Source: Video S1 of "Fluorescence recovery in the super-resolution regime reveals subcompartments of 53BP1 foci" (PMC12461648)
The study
The authors combine fluorescence recovery after photobleaching with super-resolution structured illumination microscopy, and use lattice light-sheet microscopy for long films, to study 53BP1 and the nuclear foci it forms in living human cells.

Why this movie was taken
It is part of the basic description of the cell line. The cells are hTERT-RPE1, a non-transformed human line, with EGFP inserted by CRISPR-Cas9 at the endogenous TP53BP1 gene, so green shows 53BP1-EGFP made at its own locus. No drug treatment or photobleaching is stated for this movie. One position in a glass-bottom dish was filmed by lattice light-sheet microscopy in Leibovitz's L-15 medium at 37°C, as a single panel with one channel. Images are 5 min apart; the printed clock runs from 0 to 1360 min (about 23 h). Scale bar 50 µm.

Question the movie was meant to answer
How do the level and distribution of 53BP1-EGFP in the cells behave over about a day of imaging?

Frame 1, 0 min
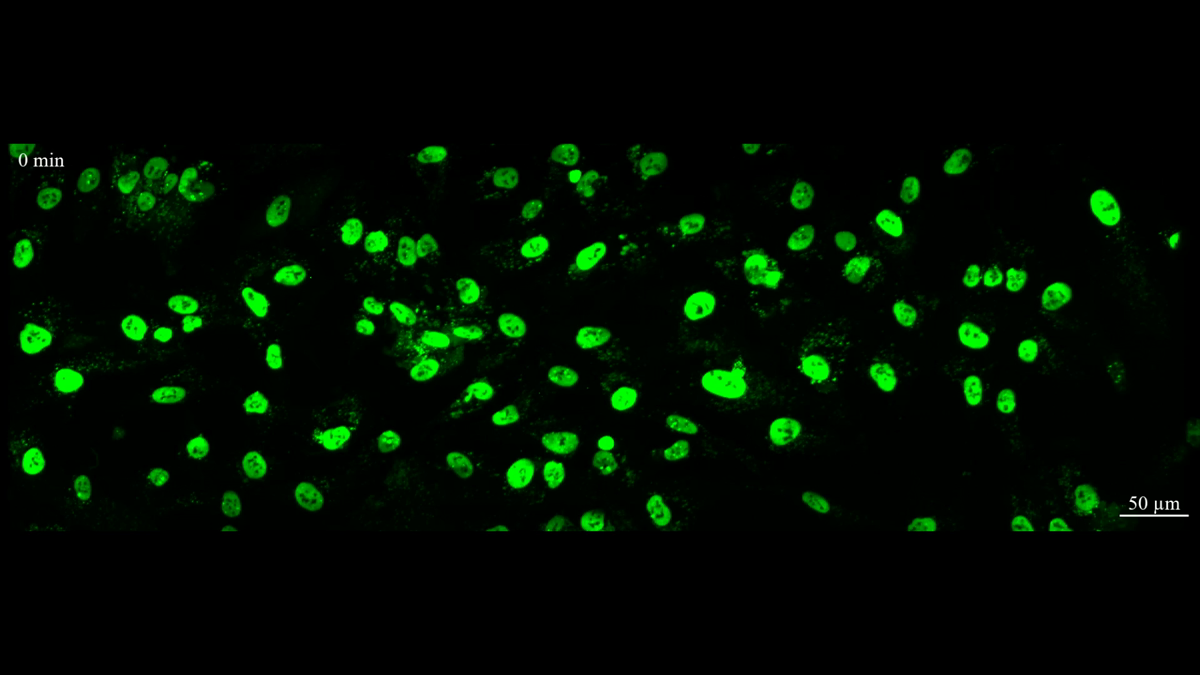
These RPE1 cells keep nearly all their 53BP1 in the nucleus, where it is poised to act on broken DNA. From other work, 53BP1 diffuses through the nucleoplasm and binds chromatin beside double-strand breaks by reading two histone marks, H4K20 methylation and damage-induced H2A ubiquitination (PMC5751214). There it builds foci that limit end resection and favour end joining; larger "53BP1 bodies" in G1 shelter lesions inherited from incomplete replication. During mitosis, recruitment to breaks is suppressed. Because EGFP sits in the endogenous gene, the signal follows 53BP1 under its own regulation, and a day of filming without stated damage can show how its level and location vary as cells move and divide.

At the start, 53BP1-EGFP fills well-separated interphase nuclei and is depleted from dark patches within them, most likely nucleoli. Nuclei differ several-fold in size and clearly in brightness, perhaps reflecting cell-cycle stage, ploidy or expression, though the brightest are saturated, which could hide foci. Most nuclei show diffuse protein rather than obvious repair foci, and a few already carry bright spots. Some nuclei are lobed, which may reflect earlier faulty division. A small bright nucleus pressed against one very large nucleus has its own cap of grains, so it probably belongs to a neighbouring cell rather than being a bud. Faint perinuclear grains in some cells are probably autofluorescent lysosomes, but tagged protein there cannot be excluded.

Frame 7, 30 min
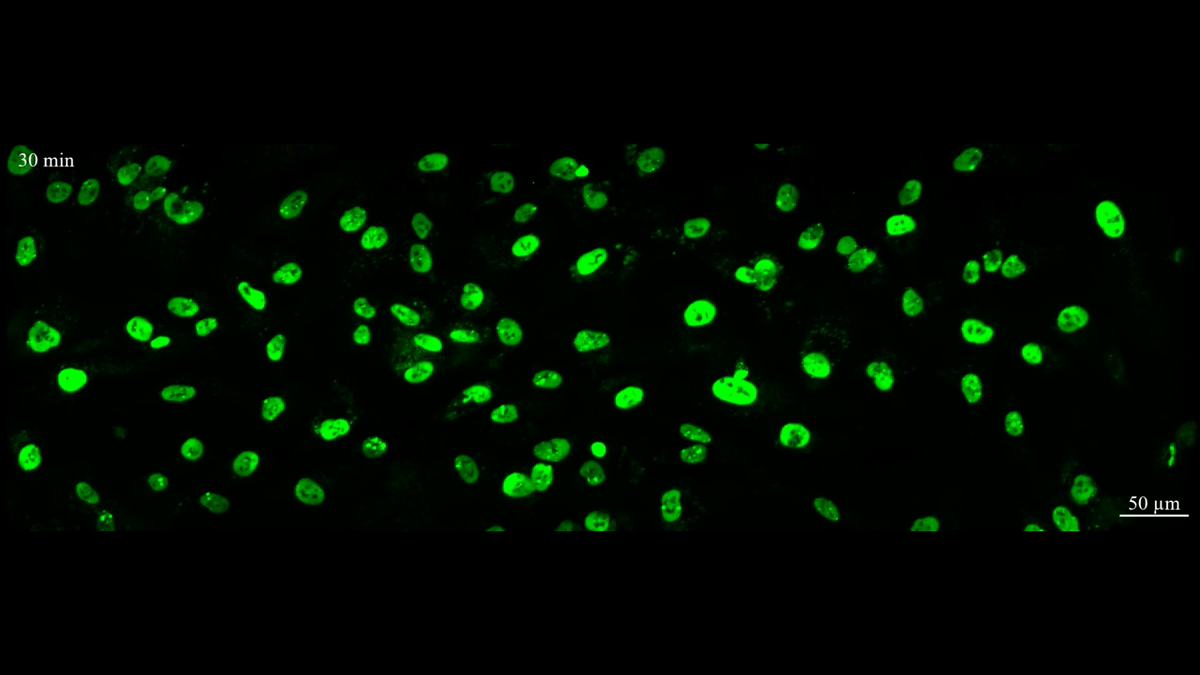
Some of the cells are gathering 53BP1 into small foci. Pinpoints that were faint or absent at the start stand out by 15 to 20 min and persist to 30 min, mostly in the dimmer nuclei. Over the same period the diffuse nucleoplasmic signal falls in many nuclei. 53BP1 moving from the diffuse pool onto damaged chromatin would fit this timing, since in other studies foci form within minutes of a break. The imaging light or the recent move into L-15 might be causing mild damage, but nothing here tests that. Bleaching probably explains much of the dimming and could also unmask foci that were already there, so the pinpoints are not all necessarily new breaks.

One cell near the left edge starts to let 53BP1 into its cytoplasm: a faint haze appears on one side of its lobed nucleus at 25 min and strengthens by 30 min, while the nucleus stays full. A local break in the nuclear envelope is the likeliest reason, though an overlapping cell is possible.

The perinuclear grains fade much faster than the nuclei, which favours autofluorescence over tagged protein, without proving it. Nuclei drift by several micrometres as the cells migrate, and no clear division is seen.

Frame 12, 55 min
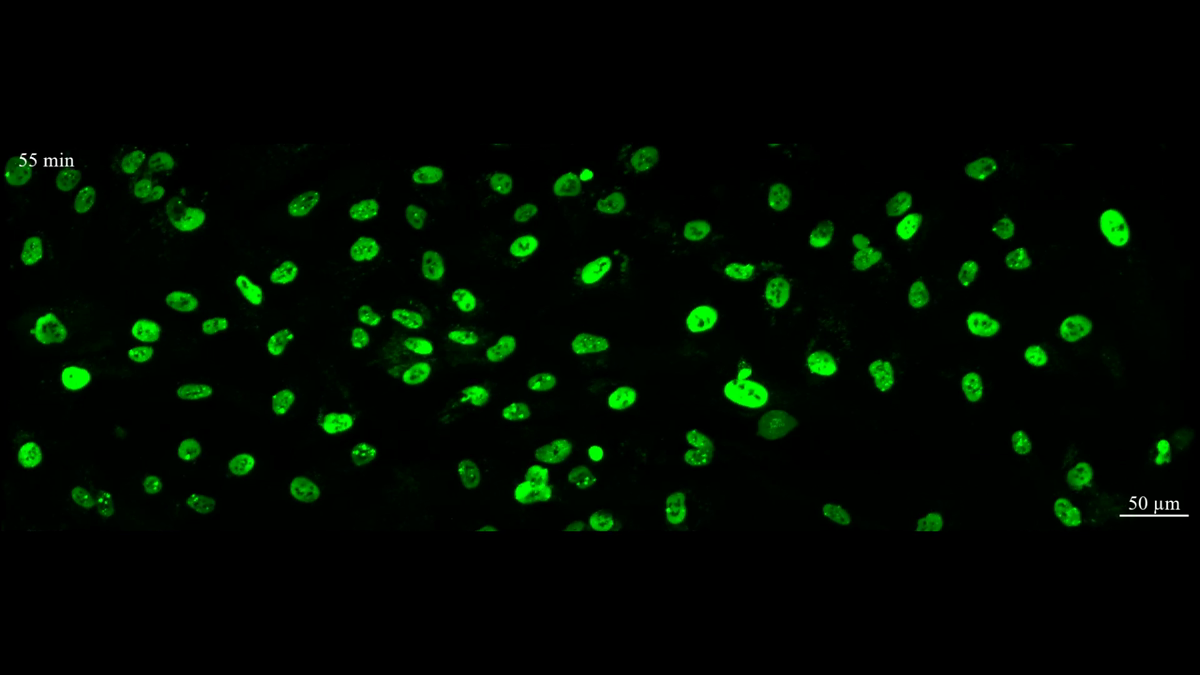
One cell, just beside the very large nucleus, enters mitosis, the first clear entry in this film. Its nucleus becomes patchier and then, at 40 to 45 min, shrinks and indents into a horseshoe, as expected if chromatin is condensing in prophase and excluding 53BP1. By 50 min 53BP1 fills the whole cell at much lower brightness, so the nuclear envelope has broken down within about 5 min and the pool has been diluted into the cytoplasm rather than lost. The cell then draws in from about 40 to 28 µm long as it rounds up. Specks remain among the chromosomes; they are probably kinetochores, where 53BP1 is known to bind in mitosis (PMC10702821), more than repair foci, though no marker here confirms it.

In the leaking cell near the left edge, cytoplasmic 53BP1 peaks at 40 to 50 min at only about 7% of the nuclear level and has roughly halved by 55 min. The nucleus neither shrinks nor empties and the cell does not round, so this is not mitosis. A small envelope rupture that is already being resealed fits best.

Elsewhere the cells stay in interphase, and several dimmer nuclei keep discrete foci, so these are not momentary flickers. Slow dimming continues, consistent with bleaching.

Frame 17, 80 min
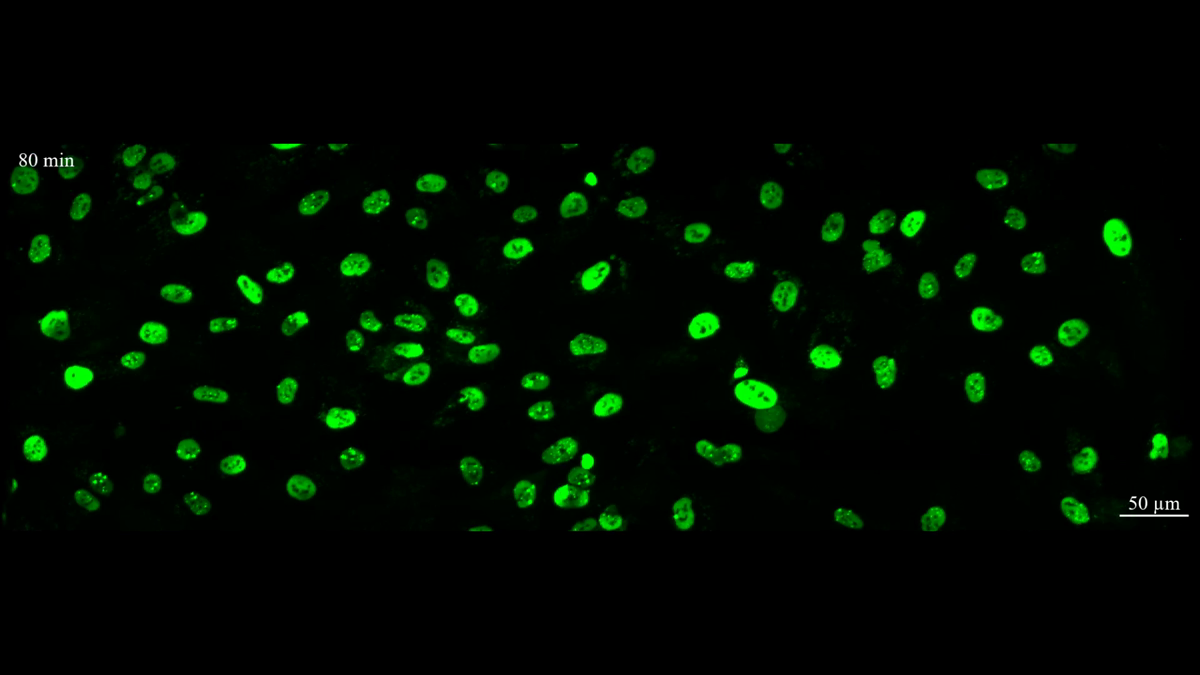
The cell beside the very large nucleus is still in mitosis at 80 min, about 30 min after its envelope broke down. It keeps rounding, from roughly 28 to 22 µm across, while 53BP1 stays dim and spread through the whole cell. No separating chromosome masses or daughter nuclei appear, so it has probably not yet completed metaphase, though without a DNA marker its exact stage is uncertain. The small bright nucleus that touched the very large one now parts from it, confirming a neighbour rather than a bud.

The interphase cells mainly crawl. Below this group, two nuclei that were separated by a narrow gap at 30 min press together by 55 min and pivot into a dumbbell by 75 to 80 min. Both keep their foci and their 53BP1, so they are sliding over each other, not dividing. In a crowded group, two overlapping nuclei slide apart by 65 min, one proving dimmer and rich in foci; their earlier brightness was partly summed signal.

The leaking cell near the left edge has cleared almost all of its cytoplasmic 53BP1 by 75 to 80 min, about 50 min after the haze appeared, as expected once a ruptured envelope reseals and import resumes.

Several dim nuclei keep recognisable foci throughout, suggesting stable 53BP1 assemblies on unresolved lesions or G1 bodies.

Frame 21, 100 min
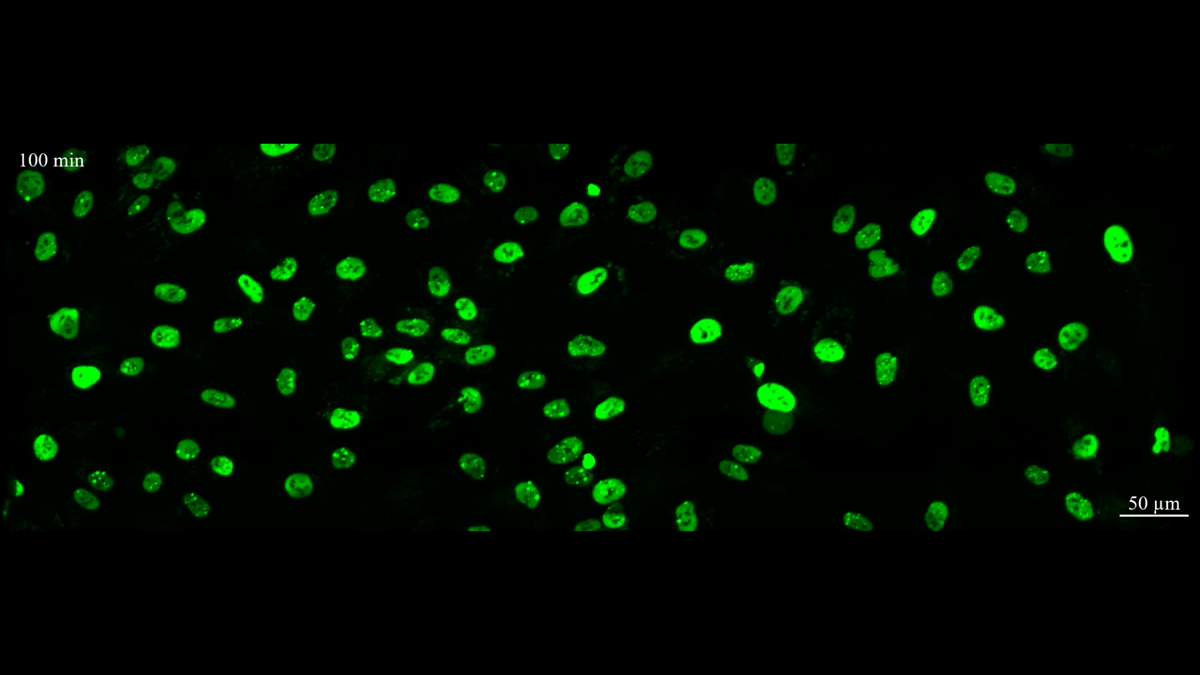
The two nuclei of the dumbbell pivot apart at 85 min and are cleanly separate by 90 to 95 min, each with a smooth outline, foci and its own nuclear pool of 53BP1. Because 53BP1 never spilled into the cytoplasm, this is sliding rather than mitosis. They may be sister cells or the two nuclei of one binucleate cell; without a membrane marker we cannot tell.

The cell beside the very large nucleus is still in mitosis, round and about 22 µm across, some 50 min after envelope breakdown. RPE1 cells elsewhere take roughly 30 min from rounding to division (PMC4946878), so its spindle checkpoint is probably still unsatisfied, perhaps through chromosome misalignment or light stress. The delay matters because, in other studies, 53BP1 works with USP28 and p53 to arrest the daughters of RPE1 cells whose mitosis is greatly prolonged. Elsewhere, interphase nuclei retain their foci.

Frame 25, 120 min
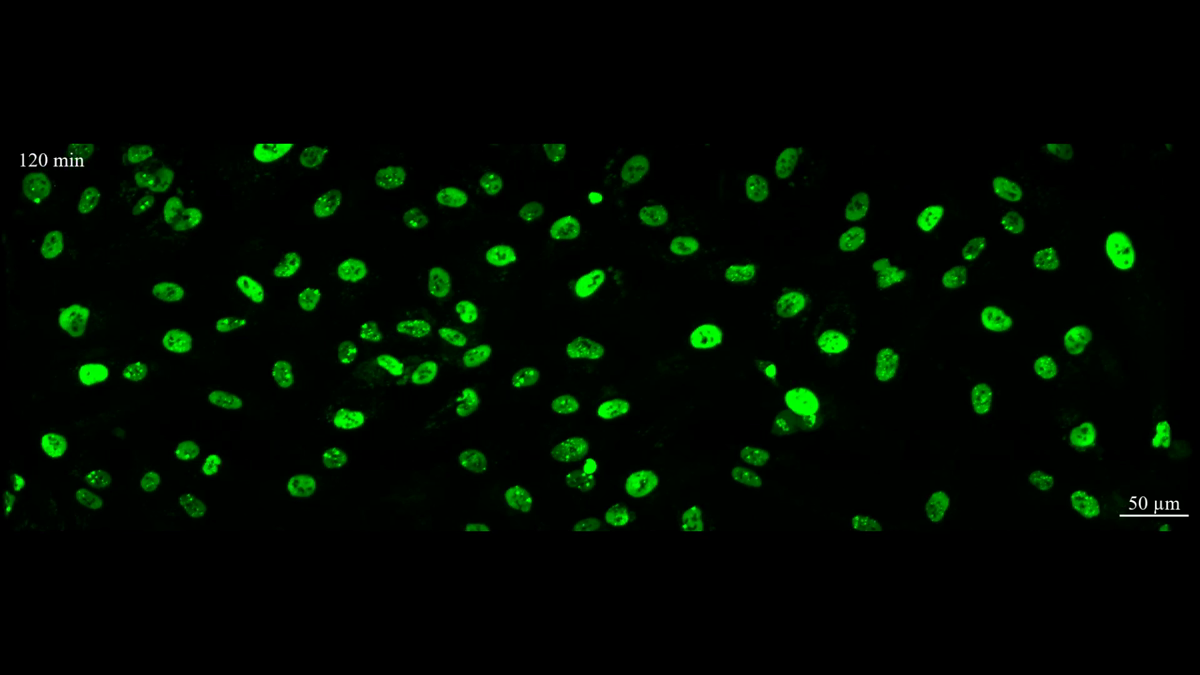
The cell beside the very large nucleus satisfies its checkpoint and divides. It is still one round cell at 105 min. By 110 min a furrow has pinched it into two lobes, so anaphase and most of furrow ingression fit within about 5 min, and by 115 min two daughters lie apart with 53BP1 still dim and diffuse. At 120 min bright, grainy patches appear in both, while their cytoplasm stays dim. Nuclear envelopes are probably re-forming and importing 53BP1. As CDK1 and PLK1 activity falls, 53BP1 is also known to lose the phosphates that block its binding to damaged chromatin, so the grains could be import into lumpy new nuclei, true foci, or both.

Mitosis lasted roughly an hour from envelope breakdown, slow but short of the 90 to 100 min reported to trigger 53BP1–USP28–p53 arrest in RPE1 cells, so that outcome now looks less likely.

Elsewhere, a small bright nucleus becomes notched and two-lobed but retains its 53BP1, so prophase is possible but unproven.

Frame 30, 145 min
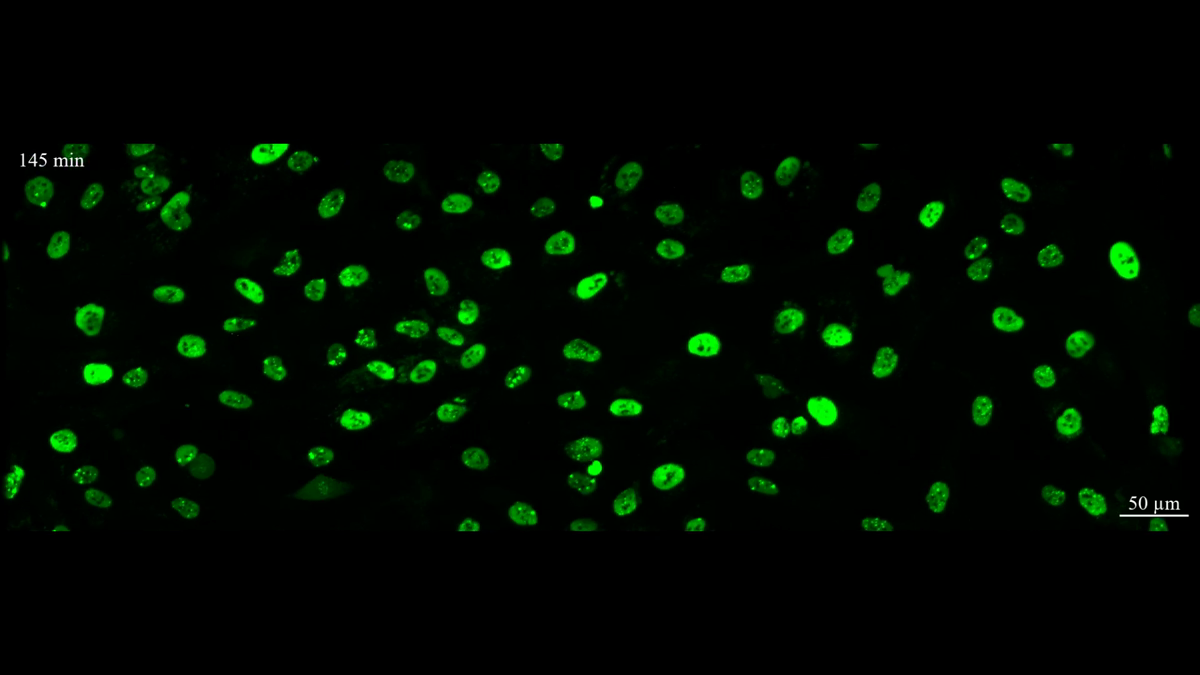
The daughters of the divided cell rebuild their nuclei quickly. By 125 min 53BP1 has left their cytoplasm for two compact nuclei, and over the next 20 min these round out and show bright spots, including some likely foci. Re-import explains the brightening; the spots may be 53BP1 binding lesions carried through mitosis, as known for early G1.

Two more cells enter mitosis. The small notched nucleus toward the lower left was indeed in prophase: its 53BP1 floods the cell by 125 min, which stays round and dim at 145 min. To its right, a bright nucleus contracts by 140 min, then disperses through a spindle-shaped cell about 50 µm long by 145 min, not yet rounded.

Near the very large nucleus, a small cell with an intensely bright, compact nucleus loses that concentration between 130 and 135 min. It stays ragged and fades instead of rounding, so nuclear rupture in a dying cell seems likelier than mitosis, but is unproven.

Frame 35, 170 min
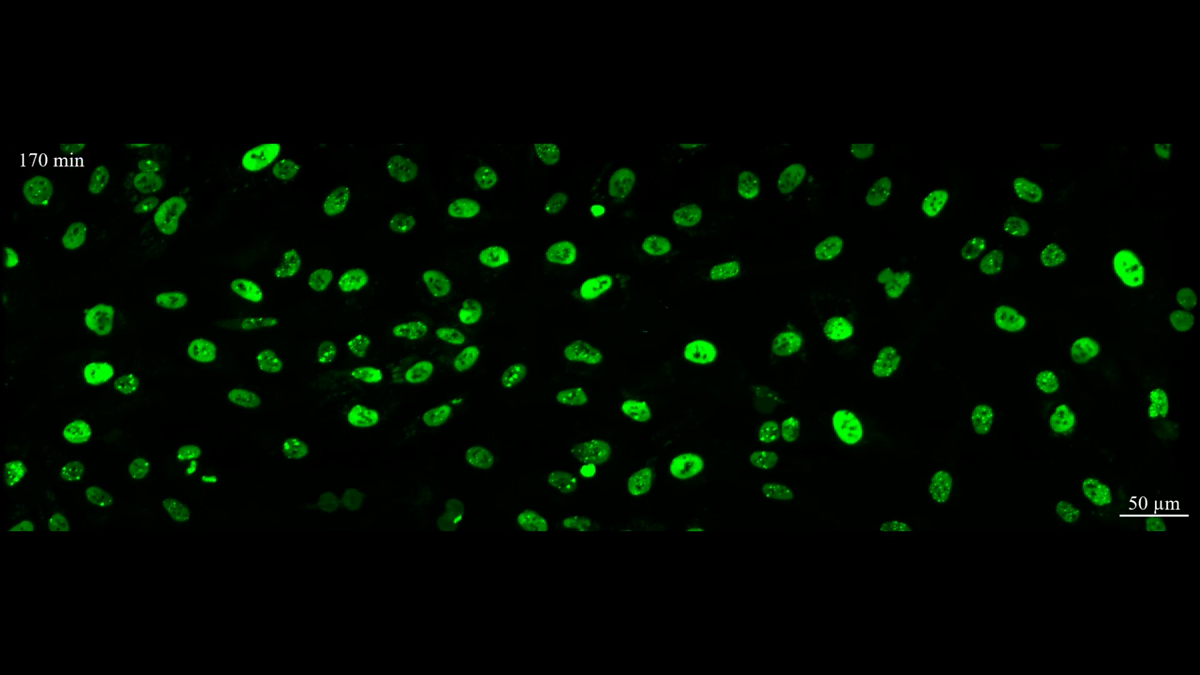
Mitosis runs at a more normal pace in the cells that entered it last. The lower-left cell begins to split by 150 min, about 25 min after its envelope broke down, and its two dim daughters lie apart by 155 min. At 165 to 170 min 53BP1 concentrates into small, intense bars in them, probably telophase nuclei importing it. The spindle-shaped cell rounds up by 155 to 160 min and has split in two, still dim, by 170 min. The first cell's hour-long mitosis thus looks like an individual delay, arguing against strong, uniform light stress.

Another cell at the lower edge releases its 53BP1 at 150 min, rounds and splits by 170 min, after only about 20 min. A bright streak sits inside it from 155 min, before division, so it is not a re-forming nucleus; its nature is unexplained. A dim, round cell that has come into view at the right edge also splits, and two daughters lie there by 170 min.

The first pair of daughter nuclei enlarge, and foci stand out as their diffuse signal falls, consistent with early-G1 53BP1 bodies. The presumed dying cell neither rounds nor divides, further weakening mitosis as an explanation.

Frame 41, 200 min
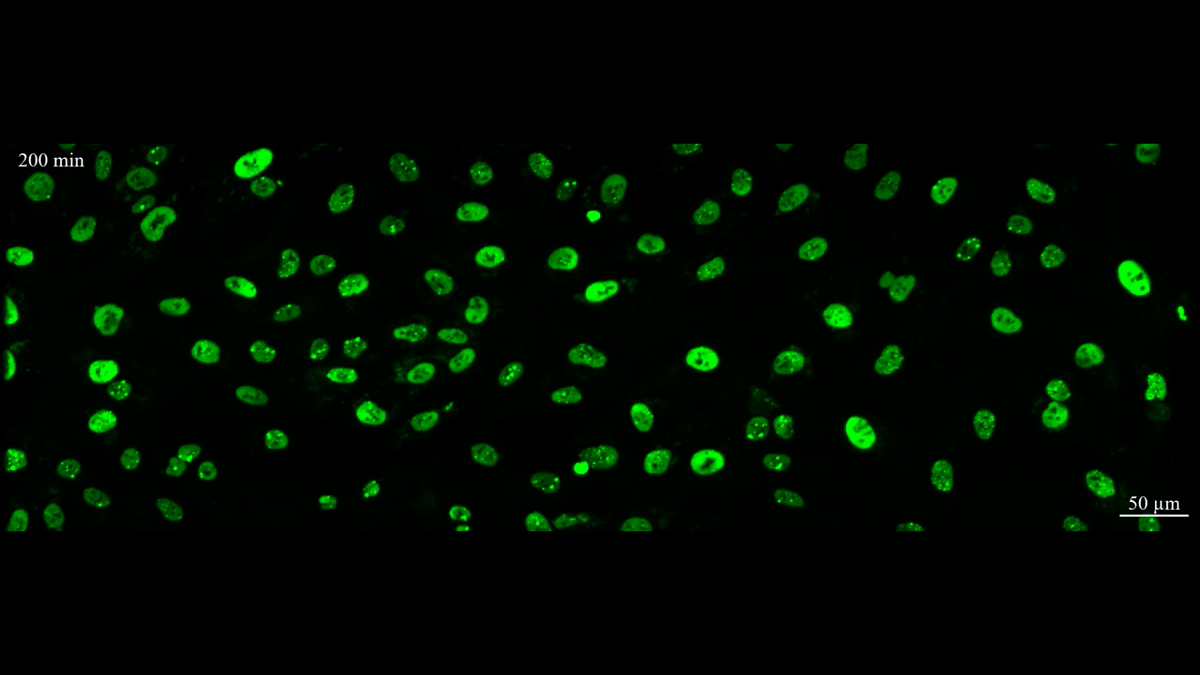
The latest daughter cells are leaving mitosis and rebuilding their nuclei, so 53BP1 moves from whole-cell dilution into compact nuclei. The daughters of the spindle-shaped cell stay dim at 175 min, show their first concentrated patches at 180 min and hold small, intense nuclei by 185 min. The right-edge pair does the same from 175 min. In the lower-edge cell the two daughters gather patches at 180 min and hold small nuclei by 190 min; its earlier streak lies where the two daughters meet and is lost among the re-forming nuclei. In all three, import therefore becomes visible within about 10 min of splitting.

In the lower-left daughters the bars open into rounded nuclei by 200 min, dimmer than before, as expected when imported protein spreads through an expanding nucleus. Their telophase identity is now well supported.

The faint, ragged cell above two foci-rich nuclei, probably the presumed dying one, keeps fading and never regains nuclear 53BP1, unlike the daughters. Those neighbours' foci persist for the whole half hour, consistent with long-lived assemblies. No new mitotic entry is clear.

